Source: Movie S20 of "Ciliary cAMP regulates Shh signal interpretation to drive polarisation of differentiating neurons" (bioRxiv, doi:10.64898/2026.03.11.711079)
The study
The authors electroporate chick embryo neural tubes in ovo, culture trunk slices ex vivo in collagen, and film single differentiating neurons while perturbing cilium-mediated Shh signalling. Neurogenin-2 is co-electroporated to promote neuronal differentiation.

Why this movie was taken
It is the carrier control (ethanol, labelled in the frame) for an experiment with cyclopamine, a Smo antagonist; no cyclopamine is present here. Left panel: merge of F-Tractin-mKate2 (magenta, filamentous actin) and GFP-GPI (green, cell membrane); overlap looks white. Right panel: F-Tractin-mKate2 alone in a false-colour scale, apparently blue for low and red for high intensity. Widefield image stacks of 40 to 50 sections, 1.5 µm apart; the methods give 5 min intervals for F-actin imaging. The printed clock runs from 0:00 to 3:40, apparently h:min. No scale bar is visible in the frames supplied, and tissue orientation is not labelled.

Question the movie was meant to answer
In carrier-only medium, where is F-actin found in a differentiating neuron, and how do its distribution and the cell's shape change, if at all, over time?

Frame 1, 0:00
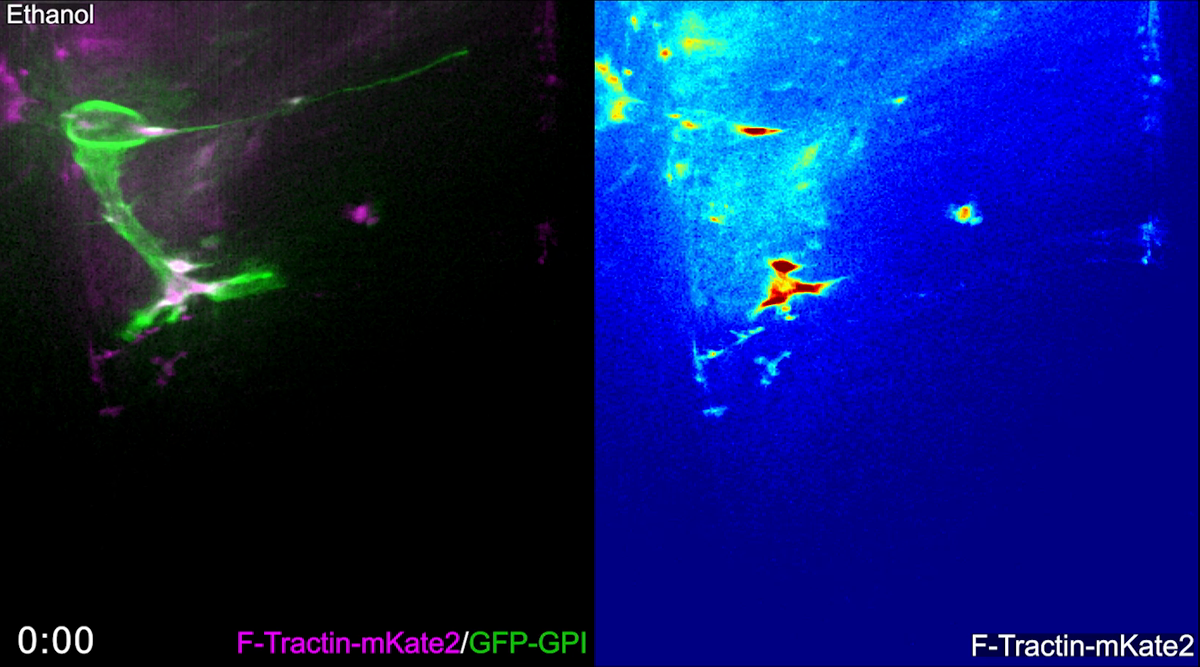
This is a differentiating neuron in a chick spinal cord slice. Newborn neurons in this tissue normally pinch off from the ventricular (apical) surface, withdraw their apical process and extend an axon. Actin drives these shape changes: contractile networks pull processes in, while polymerisation pushes growth cones forward. In other work, the cilium rebuilt after this detachment has been linked to a switch in Shh signalling that supports axon formation. The study tests whether that pathway shapes actin; this ethanol-only cell provides the baseline, with Smo not blocked by drug.

The neuron is already strongly polarised. GFP-GPI outlines a rounded cell body bearing a thick process and a long, thin one. The thick process is probably the young axon, because it ends in a branched, spread tip resembling a growth cone. F-Tractin is strongest where that tip divides, while the outer membrane lobes carry much less. A second accumulation sits where the thin process leaves the cell body, and a faint one marks a swelling along it. The thin process points toward a row of F-actin spots that may be the ventricular surface, so it could be a detached apical process, though orientation is unlabelled. Short filopodia-like protrusions project from the thick shaft. One frame cannot show whether either process is growing or retracting.

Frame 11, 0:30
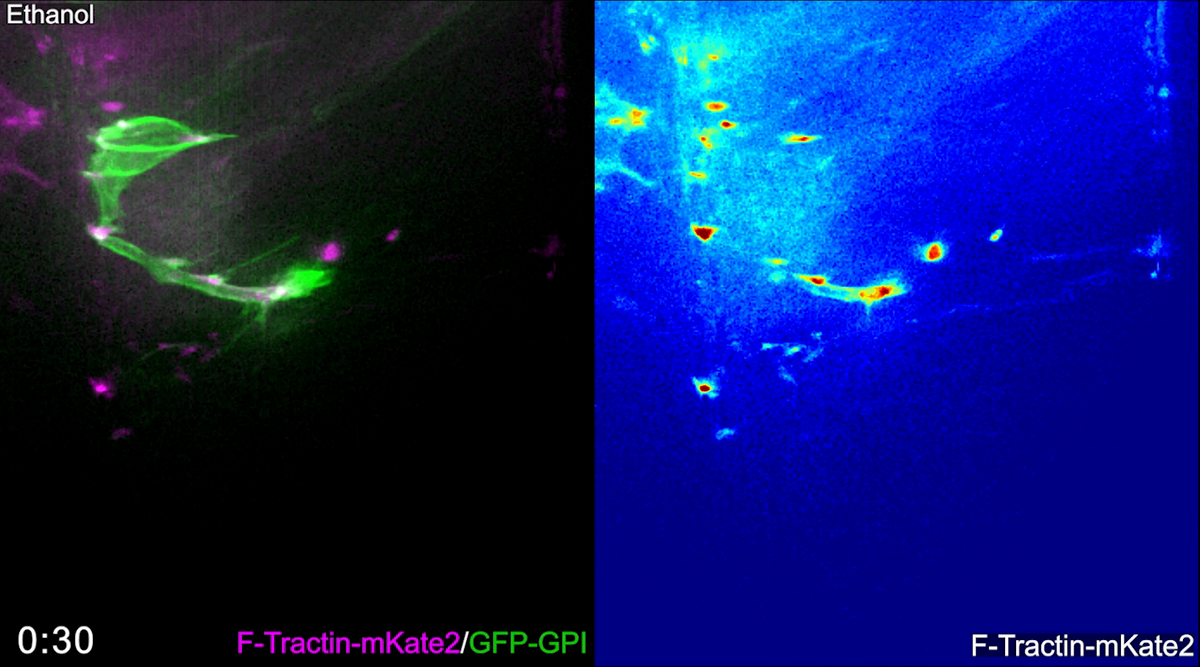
The neuron resolves its split growth cone by keeping one branch and withdrawing the other, while it also takes in its thin process. By 0:15 the discarded branch has shrunk to a stub, and F-Tractin has shifted from the fork into the surviving branch. Its membrane-rich tip surges forward until about 0:20, then becomes shorter and blunter by 0:30, with F-actin densest at its neck. Probably actomyosin collapses the losing branch and consolidates the neck into shaft, while polymerisation drives the advance.

The thin process shortens from its far end and is a stub at 0:30. The F-actin at its base persists but is smaller, which supports retraction of a detached apical process, though part of it may have left focus.

A small F-actin spot on the axon shaft intensifies as the shaft bends sharply there. It may be an adhesion resisting growth-cone pull or a local contraction; these frames cannot separate the two.

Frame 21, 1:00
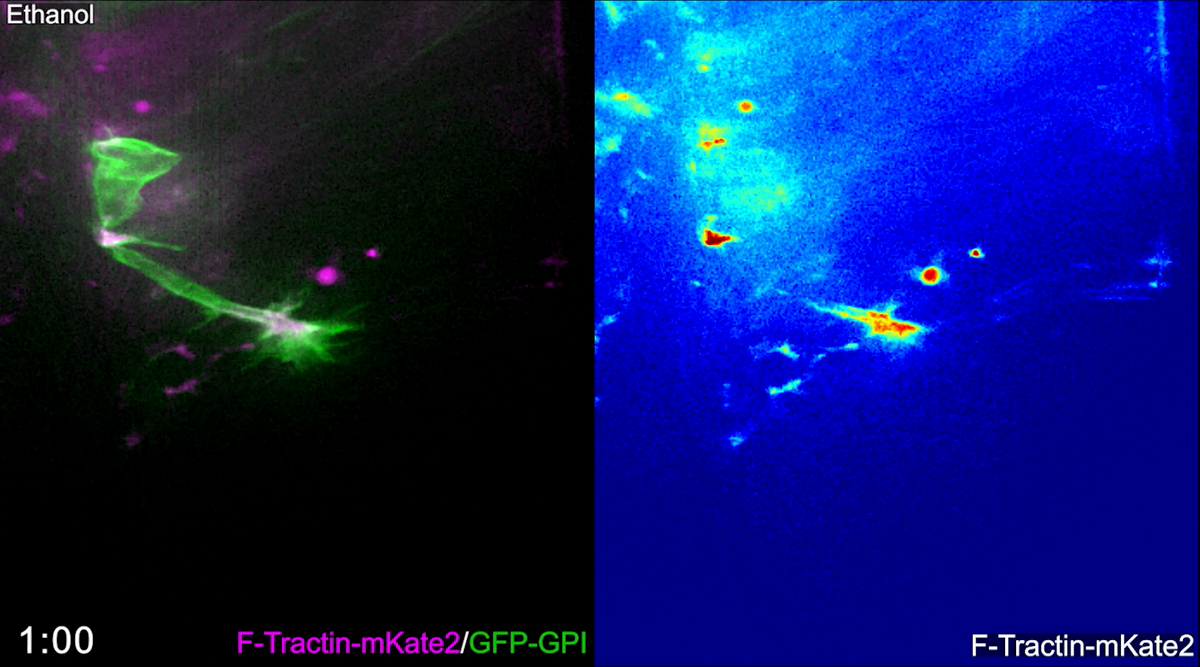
The growth cone reopens and steers while the cell body starts to move into the tapered first segment of the axon and absorbs what remains of the thin process. The blunt tip fans into several membrane-rich fingers by 0:45, then swings to a new heading and spreads into a fringe of filopodia by 1:00; the curved distal shaft straightens behind it. F-Tractin joins along the distal shaft and then concentrates in the growth cone's centre, leaving the fringe dimmer. Probably the cone is exploring, with central actin coupling the pull to the shaft; net advance is small.

The thin process's base loses its F-actin by 1:00, as expected if actin-driven retraction is finishing, although a fine filament reappeared briefly at 0:50. From 0:50 to 1:00 the cell body's front edge fills the tapered segment almost to the axon's bend, an advance of about half a cell-body length, while its rear edge moves little beyond the tissue's slow drift. This stretching looks like the first step of translocation.

The bend persists while its F-actin dims around 0:45, which argues against sustained local contraction as its only cause. The patch then recovers, sends out a thin side protrusion and is very bright at 1:00, just as the cell body's front arrives.

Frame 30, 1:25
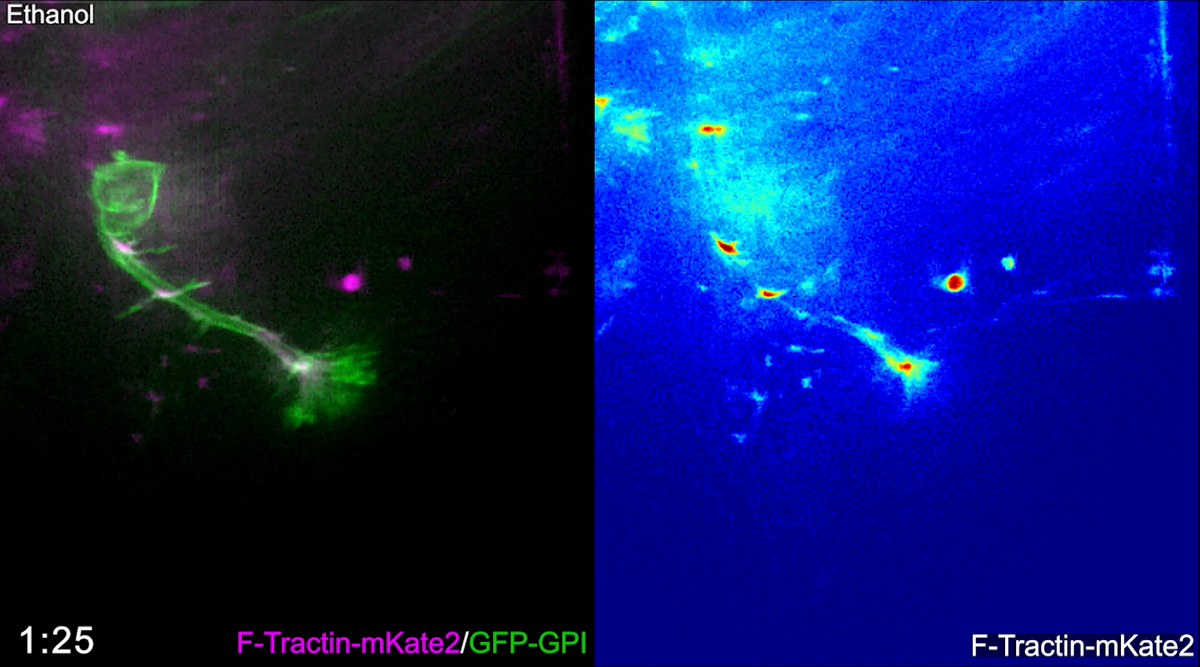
The cell body completes a short translocation toward the axon's bend. Its front already lies against the bend, and its rear edge now comes forward by about a quarter of its length, well beyond the tissue's drift over this time. From 1:15 a small scrap of membrane trails behind it, and by 1:25 it is a compact, rounded body where the tapered segment used to be. An F-actin spot near its rear stays in place as it leaves, so this is either left behind or a neighbour's. In migrating neurons, actomyosin can pull the nucleus from ahead or push it from behind (PMC7080992). The strong F-actin at the bend at 1:00 to 1:05 would suit a pull, but force is not reported here.

The bend opens into a smooth curve. Its F-actin drops at 1:10, then returns by 1:15 stretched along the shaft without restoring the angle, perhaps because an adhesion or local tension was released.

The axon starts new side protrusions: a compact F-Tractin spot appears mid-shaft by 1:15, a side filament extends there by 1:20, and filaments project on both sides by 1:25. In sensory axons, actin patches precede filopodia (PMC8899016), and the order fits. The growth cone's fringe widens into a membrane-rich fan with F-Tractin narrowing to its neck, and advances modestly along a new heading.

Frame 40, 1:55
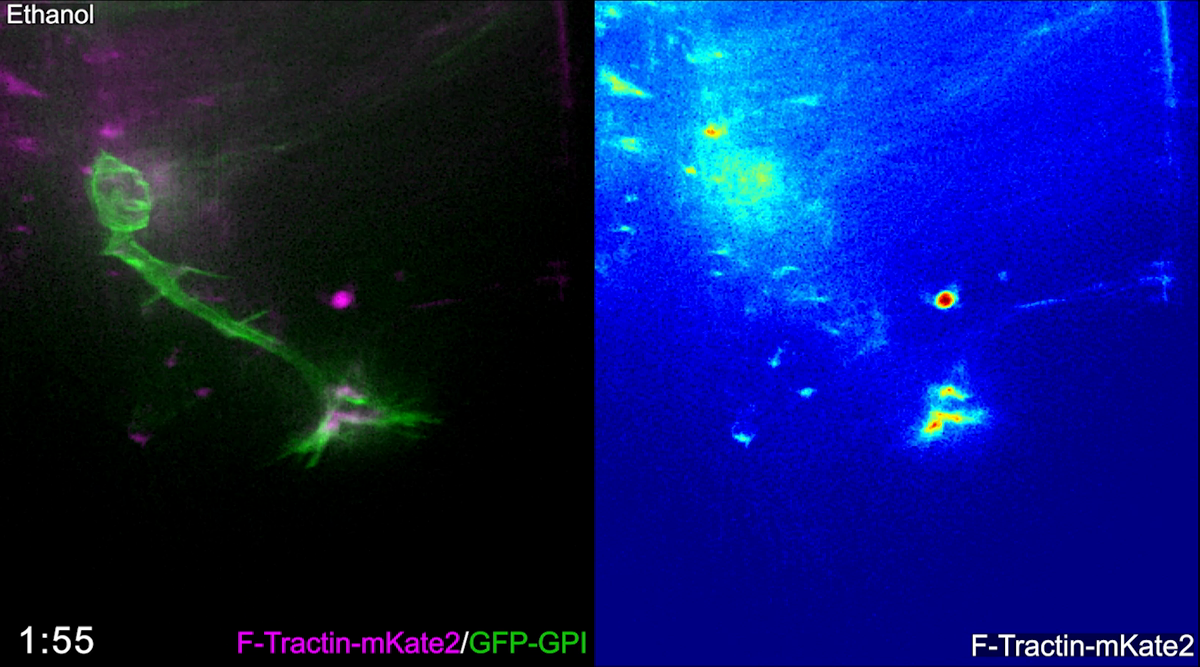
The neuron concentrates its F-actin in the growth cone as the axon lengthens and straightens. The fan seen at 1:25 spreads to 1:35 and divides into stiff, membrane-rich fingers by 1:40. F-Tractin leaves the neck, is diffuse within the cone by 1:40, then gathers from 1:45 into bars at the finger bases, while the finger tips stay dimmer. Probably filaments bundle at the roots of filopodia, where retrograde flow and adhesion could turn polymerisation into traction. The cone advances clearly beyond its former neck and ends with two main groups of fingers.

The two shaft patches persist to about 1:35, then fade by 1:40, and the paired side filaments disappear with them. Other short filaments appear later at different sites with little F-actin, so these look like transient filopodia, not collateral branches.

The former bend is now nearly straight, consistent with pull from the cone. The cell body's trailing membrane scrap is gone by 1:45, which finishes its short translocation. It then narrows and creases, and its junction with the axon pinches, but it makes no further advance along the axon. Growth-cone advance and cell-body movement therefore come at different times here.

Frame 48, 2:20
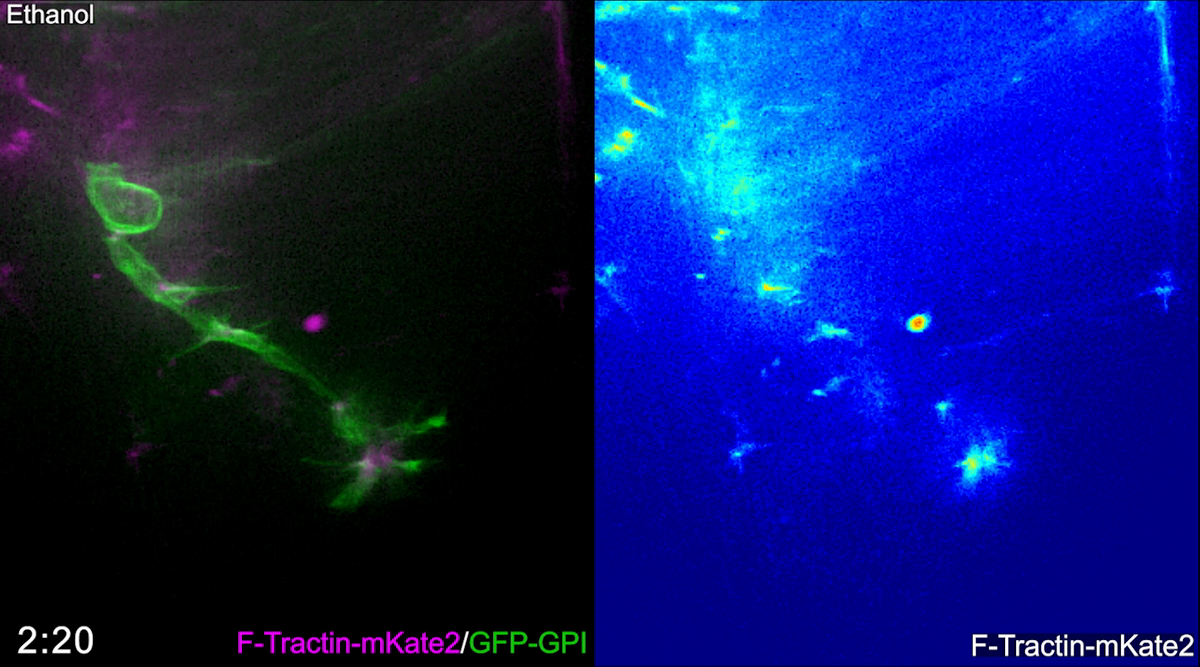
The growth cone turns and advances by replacing one set of fingers with another. Its two main finger groups persist at 2:00, but by 2:05 a broad fringe opens between them, and the cone moves through this gap by 2:15. F-Tractin leaves the bars at the finger bases, dims during the turn, then gathers in the new cone's centre beneath radiating fingers. A small F-actin spot remains behind, where the old neck is becoming shaft. Probably the bundles disassemble while actin rebuilds along the new heading, and the spot could be a residual adhesion.

Side protrusions return on the shaft, with F-actin at their bases. One lengthens until its tip meets a bright F-actin body at 2:10 and 2:15, at least in projection, then has let go and shortened by 2:20 while its basal actin persists, so it behaves as an exploratory filopodium. The body and axon were already drawing closer before the tip arrived, and did so no faster during contact, so the filopodium need not be pulling.

The cell body loses its crease and becomes a smooth, tilted oval behind a narrow junction carrying faint F-actin. It shifts only slightly toward the axon, about as far as the surrounding tissue drifts, so it is not translocating now.

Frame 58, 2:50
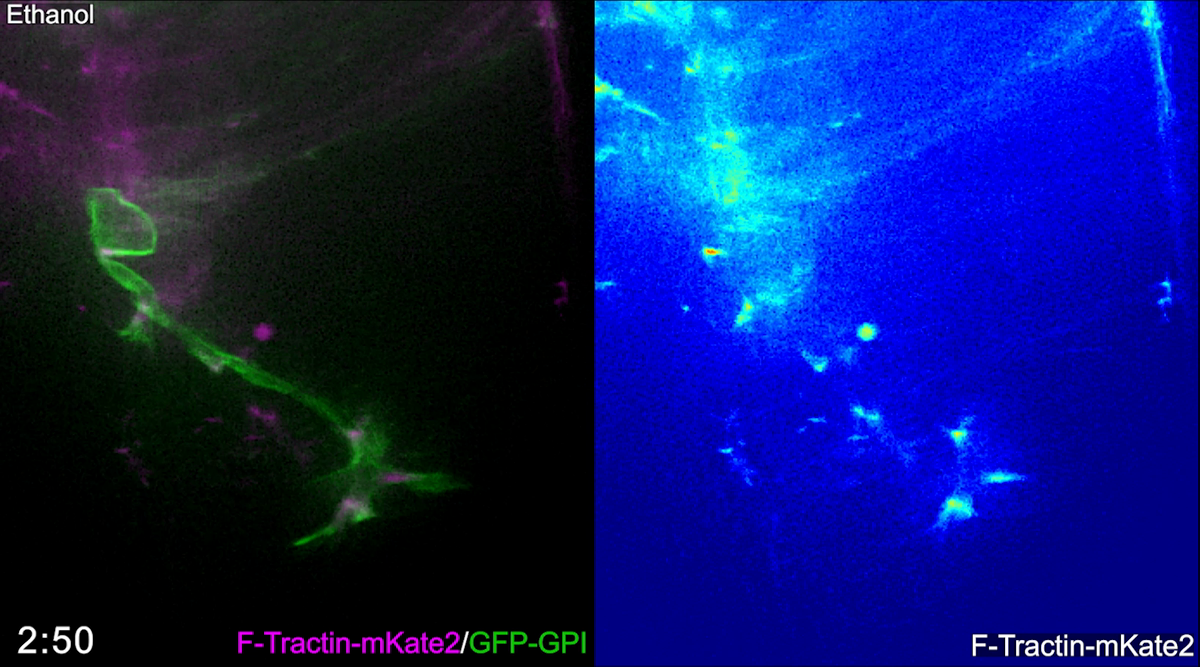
The growth cone splits into two competing branches by dividing its F-actin. The single central focus at 2:20 stretches along one finger by 2:30, then separates by 2:35 into a focus inside that finger and another at the base of the opposite lobe, which narrows and sends out a long finger by 2:50. Probably each new domain has its own polymerisation and adhesion. Neither branch has won yet.

The F-actin spot left at the old neck persists and brightens, the shaft turns sharply there, and a small membrane fringe appears beside it. That supports an adhesion that can also seed protrusion.

The proximal shaft patch swaps filaments on one side for a short, splayed, actin-bearing protrusion on the other, while a mid-shaft filament comes and goes.

At the junction with the axon, F-Tractin condenses by 2:40 and the adjoining edge of the cell body flattens, suggesting local contraction. The cell body shifts that way, but the shaft and nearby tissue shift too, so drift could contribute to this apparent translocation.

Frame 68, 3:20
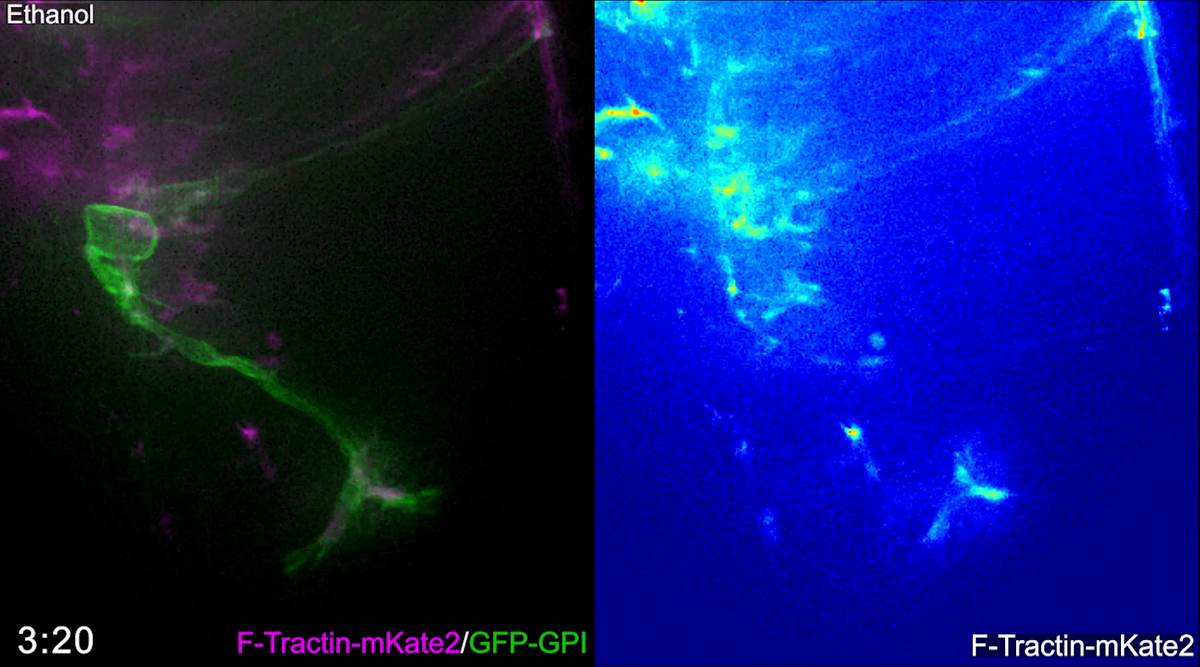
The growth cone keeps both branches but shifts its F-actin toward one. F-Tractin runs down the opposite branch as its tip splays into fingers, then forms a brighter bridge from the neck into the first branch by 3:20, leaving the other dimmer. The favoured branch becomes shorter and broader, so actin enrichment here does not mean faster extension. The sharp turn at the neck smooths into the fork, and its F-actin spot stretches and moves forward, which argues against a fixed adhesion there. Probably the neck is being consolidated into shaft.

The proximal side protrusion elongates, spreads a small growth-cone-like tip by 3:00, carries F-actin outward by 3:05, then thins and is gone by 3:15. It was a failed collateral-like attempt. The mid-shaft patch sprouts filaments at 2:55 and loses them by 3:00.

Junctional F-Tractin dips, peaks again around 3:00 to 3:05, then disappears by 3:10. Meanwhile the adjoining axon swells and creases, perhaps as contraction pushes cytoplasm into it, but the cell body has not followed.

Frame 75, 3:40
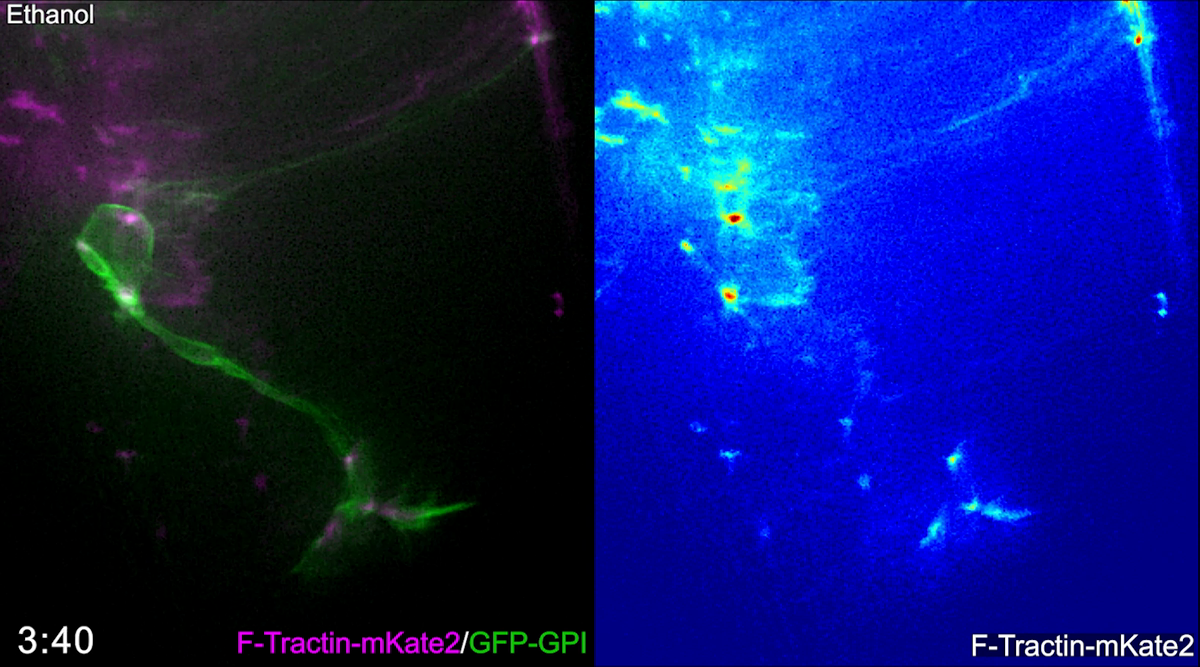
The neuron ends the movie by building strong F-actin foci around its cell body as the body stretches into the axon. By 3:35 F-Tractin condenses at the cell body's side edge and where the swollen first segment narrows into axon. By 3:40 the axonal focus is intense and another shines within the cell body's outline, though a neighbour could contribute. The cell body's front advances by more than half its length and merges with much of that swelling, leaving a fold along one side. Probably contraction draws or pushes cytoplasm forward, but nothing here reports force; because its far edge barely moves, this is elongation, which could precede translocation if the rear followed.

In the growth cone, a neck focus returns by 3:30, and actin then separates into neck, fork and branch foci. The favoured branch broadens at 3:30 and sends out a long finger by 3:40, while the other stays without advancing. F-actin enrichment is therefore compatible with both shortening and extension of the same branch. Proximal side protrusions gain actin at 3:25 to 3:30, then disappear.

In carrier alone, F-actin thus repeatedly appears and fades at the growth cone, shaft patches and cell-body junction as the axon lengthens.

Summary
A newborn neuron builds its shape by deploying actin locally: contraction can withdraw a process, while polymerisation and adhesion drive a growth cone. This cell is polarised at 0:00, with F-actin at the fork of its probable axon and at the base of a thin, possibly apical process. By 0:30 it has dropped one growth-cone branch and shortened the thin process to a stub; the base's F-actin is gone by 1:00. Between 0:50 and 1:40 the cell body moves into the tapered first segment of its axon, front edge first and rear edge second, roughly halving its distance to the bend. The growth cone repeatedly rebuilds itself, as a filopodial fringe at 1:00, a fan at 1:25, stiff fingers at 1:55, a new heading by 2:15 and two branches from 2:35. Meanwhile the axon straightens and its shaft roughly doubles in length. Shaft actin patches emit side protrusions that disappear, including one with a spread tip at 3:00. Late on, F-actin pulses at the cell-body junction (2:40 to 3:05), then at the swollen proximal axon by 3:40, as the cell body elongates. Contraction there is inferred.

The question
In carrier alone, F-actin is concentrated in discrete, changing sites: the growth cone's neck, centre and finger bases; the thin process's base early on; transient shaft patches; and the cell-body junction and proximal axon later. The cell loses its thin process, moves its cell body a short way, extends its axon and remodels its growth cone. The movie answers the descriptive question clearly for this neuron: 0:00, 0:30 and 1:00 show process loss; 0:45 and 1:25 show cell-body movement; 1:55 and 2:50 show growth-cone redistribution; 2:50 and 3:40 show cell-body foci. Growth fits earlier work in which ethanol-treated neurons kept extending axons (PMC7252506), and the paper's Movie S15 shows similar growth-cone and shaft actin. It only partly establishes a baseline, because it follows one cell, widefield overlap obscures neighbours, and tissue drift accounts for much of the smaller cell-body shifts after 1:40. It cannot show Shh dependence.

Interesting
First, the cell body translocates as the bend's F-actin peaks (1:00 to 1:05), and at 3:20 to 3:40 its front stretches forward again beside a new F-actin focus. Actin ahead of the cell body may pull it in steps. Confidence is high for the first movement and low for the cause; image a nuclear marker with a myosin II reporter, then inhibit myosin locally.

Second, growth-cone F-Tractin stays strong to about 1:00, then falls by roughly two thirds by 2:50, while foci around the cell body are intense at 3:40. Nearby background dims by less than a fifth, so global bleaching is not enough. The neuron may shift from growth-cone remodelling toward cell-body contraction. Confidence is low, because focus and a neighbour could contribute; confocal imaging of sparse cells would test it.

Third, shaft patches generate side protrusions, but none seen becomes a stable branch. They may lack microtubule entry, which branch maturation requires in sensory axons (PMC8899016). Confidence is high for transience within this movie and low for the mechanism; image EB3 comets with F-Tractin, and test whether local microtubule stabilisation preserves them.

